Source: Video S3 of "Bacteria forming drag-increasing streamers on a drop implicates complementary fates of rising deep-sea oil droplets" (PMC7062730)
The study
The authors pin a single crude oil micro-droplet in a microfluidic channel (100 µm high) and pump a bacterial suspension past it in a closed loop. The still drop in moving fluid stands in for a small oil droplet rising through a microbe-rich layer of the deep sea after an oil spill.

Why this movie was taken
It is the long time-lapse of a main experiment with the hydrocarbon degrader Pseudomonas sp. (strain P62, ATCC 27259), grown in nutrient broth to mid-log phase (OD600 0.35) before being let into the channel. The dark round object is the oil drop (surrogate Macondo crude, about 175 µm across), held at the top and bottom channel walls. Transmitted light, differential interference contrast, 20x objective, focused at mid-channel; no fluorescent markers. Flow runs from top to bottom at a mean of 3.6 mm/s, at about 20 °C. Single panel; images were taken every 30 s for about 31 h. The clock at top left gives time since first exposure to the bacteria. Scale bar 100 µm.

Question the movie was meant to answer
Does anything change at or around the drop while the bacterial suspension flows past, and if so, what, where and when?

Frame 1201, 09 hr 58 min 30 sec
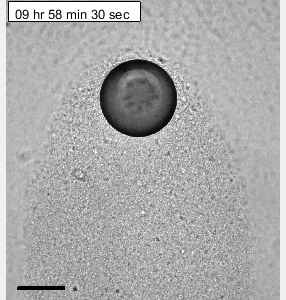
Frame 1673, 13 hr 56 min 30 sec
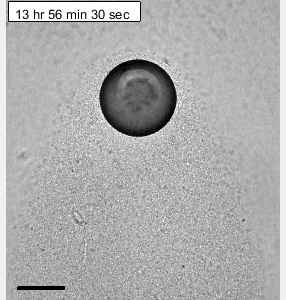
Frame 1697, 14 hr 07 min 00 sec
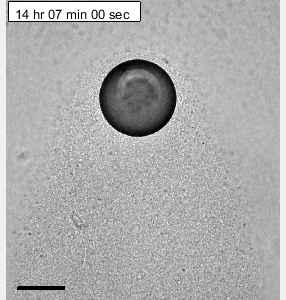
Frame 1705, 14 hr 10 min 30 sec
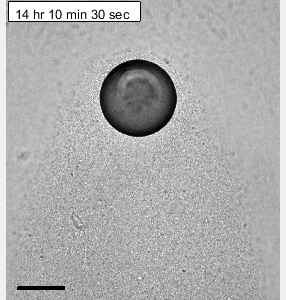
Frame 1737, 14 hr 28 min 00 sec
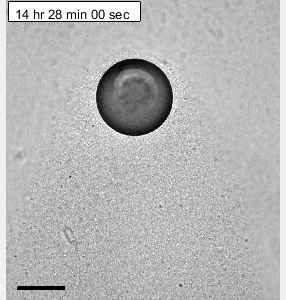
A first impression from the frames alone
A body glides around the drop at a small standoff for half a day, through the whole drainage phase. Seen: a dark body near the front shoulder holds a similar place from about 9 to 14 h. It then moves around the flank, reaching the drop's widest point by about 22 h, apparently the same object throughout. By eye it stays only about 10-20 µm from the oil edge and covers of the order of 100 µm of arc. A fixed spot near the other front shoulder hardly moves, so this is not field drift. Inference: the body is held in a cohesive but nearly transparent shell that creeps around the drop even while the grainy mat almost vanishes. The drop would then never be truly bare after the first colonisation.

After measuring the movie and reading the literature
Clump creeps around oil drop for hours
One dark clump beside one oil drop can be followed for about 18 hours as it creeps some 100 micrometres around the drop together with the bacterial coat, which suggests, but does not prove, that a connected coat keeps sliding rearward even when the drop looks almost bare.

What could not be tested comes first: there is no focus series, matrix stain or deliberate pump stop, so the clump's depth, the coat's composition and the cause of its motion are open. The case is one body on one drop; 0 of 3 other opened movies repeat it.

Seen: a dark body at the drop's front shoulder travels around the drop. With the outline refitted in every image it forms one unbroken line from about 4-5 h to about 23 h; the doubtful stretches hold up image by image. It goes from about 29° to 95° from the upstream pole, an arc of 108 µm, and passes the widest point near 22 h, as the first reader said. Its standoff is not constant: 5, then 20, then 13, then about 19 µm. Drift is excluded by a wall mark. It speeds up from 0.7 µm/h at 4-11 h to 18 µm/h at 18-20.4 h.

It does not move alone. At 8-14 h all 10 off-front sectors of the coat move rearward, slowest near the front. In the thin phase the sign is rearward in 34 of 40 sector-windows, opposite in 3 and zero in 3, but correlations are weak, rates scatter and some sectors contain the body, so this supports a creeping coat without measuring it. Faint streaks run parallel to the body.

Just before 15 h the body jumps 11-14 µm upstream within one 3.5 min interval, then advances again, while wall mark and drop stay still. That suggests a strained attachment. Evidence that the coat recoils with it is thin: one of two body-free right-hand sectors steps back above null level, left sectors barely move, and the mat's 1-2 px back-step is matched in other intervals. A second excursion, at 20.48 h, is local to the body. A flow hiccup is possible; a floc landed nearby in the same minutes.

So a floc held in a connected, creeping coat is the best reading; a continuous shell all round the drop is likely but not shown, and a wall-bound or tethered clump is not excluded. Blurring at 15-20 h and S2, where the coat slides briefly and then holds, count against a general claim.

The paper already says a thin polymer shroud covers the whole drop, and the group's 2019 paper says a Marinobacter film continually flows rearward. What remains is one measured Pseudomonas example through the thin phase.

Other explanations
1. Clump creeping or rolling on a channel wall (about 0.12). For: blurred at 15-20 h, no focus series. Against: it follows the drop's contour and moves like the neighbouring in-focus coat at 8-14 h; the authors give a depth of field of about 5 µm and place streamers at mid-plane, though not for this body.
2. Floc on a local tether or strand, no continuous shell (about 0.2; a connected material but not a shell all round). For: both backward steps are clear only at or near the body. Against: rearward sign in 34 of 40 thin-phase sector-windows.
3. Two or more objects mistaken for one (about 0.03). Against: continuous at 3.5 min cadence.
4. Stage or drop drift (below 0.02). Against: wall-mark reference.
5. Particle on a mobile oil interface (about 0.05). Against: the body stands 5-20 µm off the oil; stills of the clean drop show a different particle pattern each time (particles not tracked).
6. For the 14.99 h step only, a brief flow hiccup and not a broken strand (about 0.4). For: a floc appears at the other shoulder in the same few minutes. Against: drop position unchanged, step one-sided.

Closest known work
Nearest: PMC6760120 (White 2019, same group; passages opened). A Marinobacter film up to about 50 µm thick on a pinned drop 'appeared quite malleable and continually flows towards the rear of the droplet'; the Pseudomonas tail disperses after 14 h and regrows 'denser and stiffer'. Same: a bacterial coat flowing rearward on a sheared drop. Left as new: one body showing such creep for Pseudomonas, through the thin phase, with speeds and a backward step.
PMC7062730 (source, opened): shroud and life cycle, no motion of the shroud.
PMC4997318 (abstract only): beads in floc streamers show nonlinear deformation and failure in flow.
PMC5736630 (abstract only): P. aeruginosa PAO1 forms elastic films at a hexadecane-water interface.
PMC8352988 (abstract only): model of viscoelastic biofilm migration in shear.

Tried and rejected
Two trackers lost the body after about 18.5 h and were discarded after viewing showed it plainly; a halo-corrected tracker followed it. Polar correlation locked on the drop's static halo and was repeated with halo removed and a mismatched-frame null. An apparent identity switch at 15 h was a backward step of the same body. A shell-wide recoil, claimed in my first draft, is narrowed: sectors free of the body support it only weakly. The same long creep was looked for in S2 and not found.

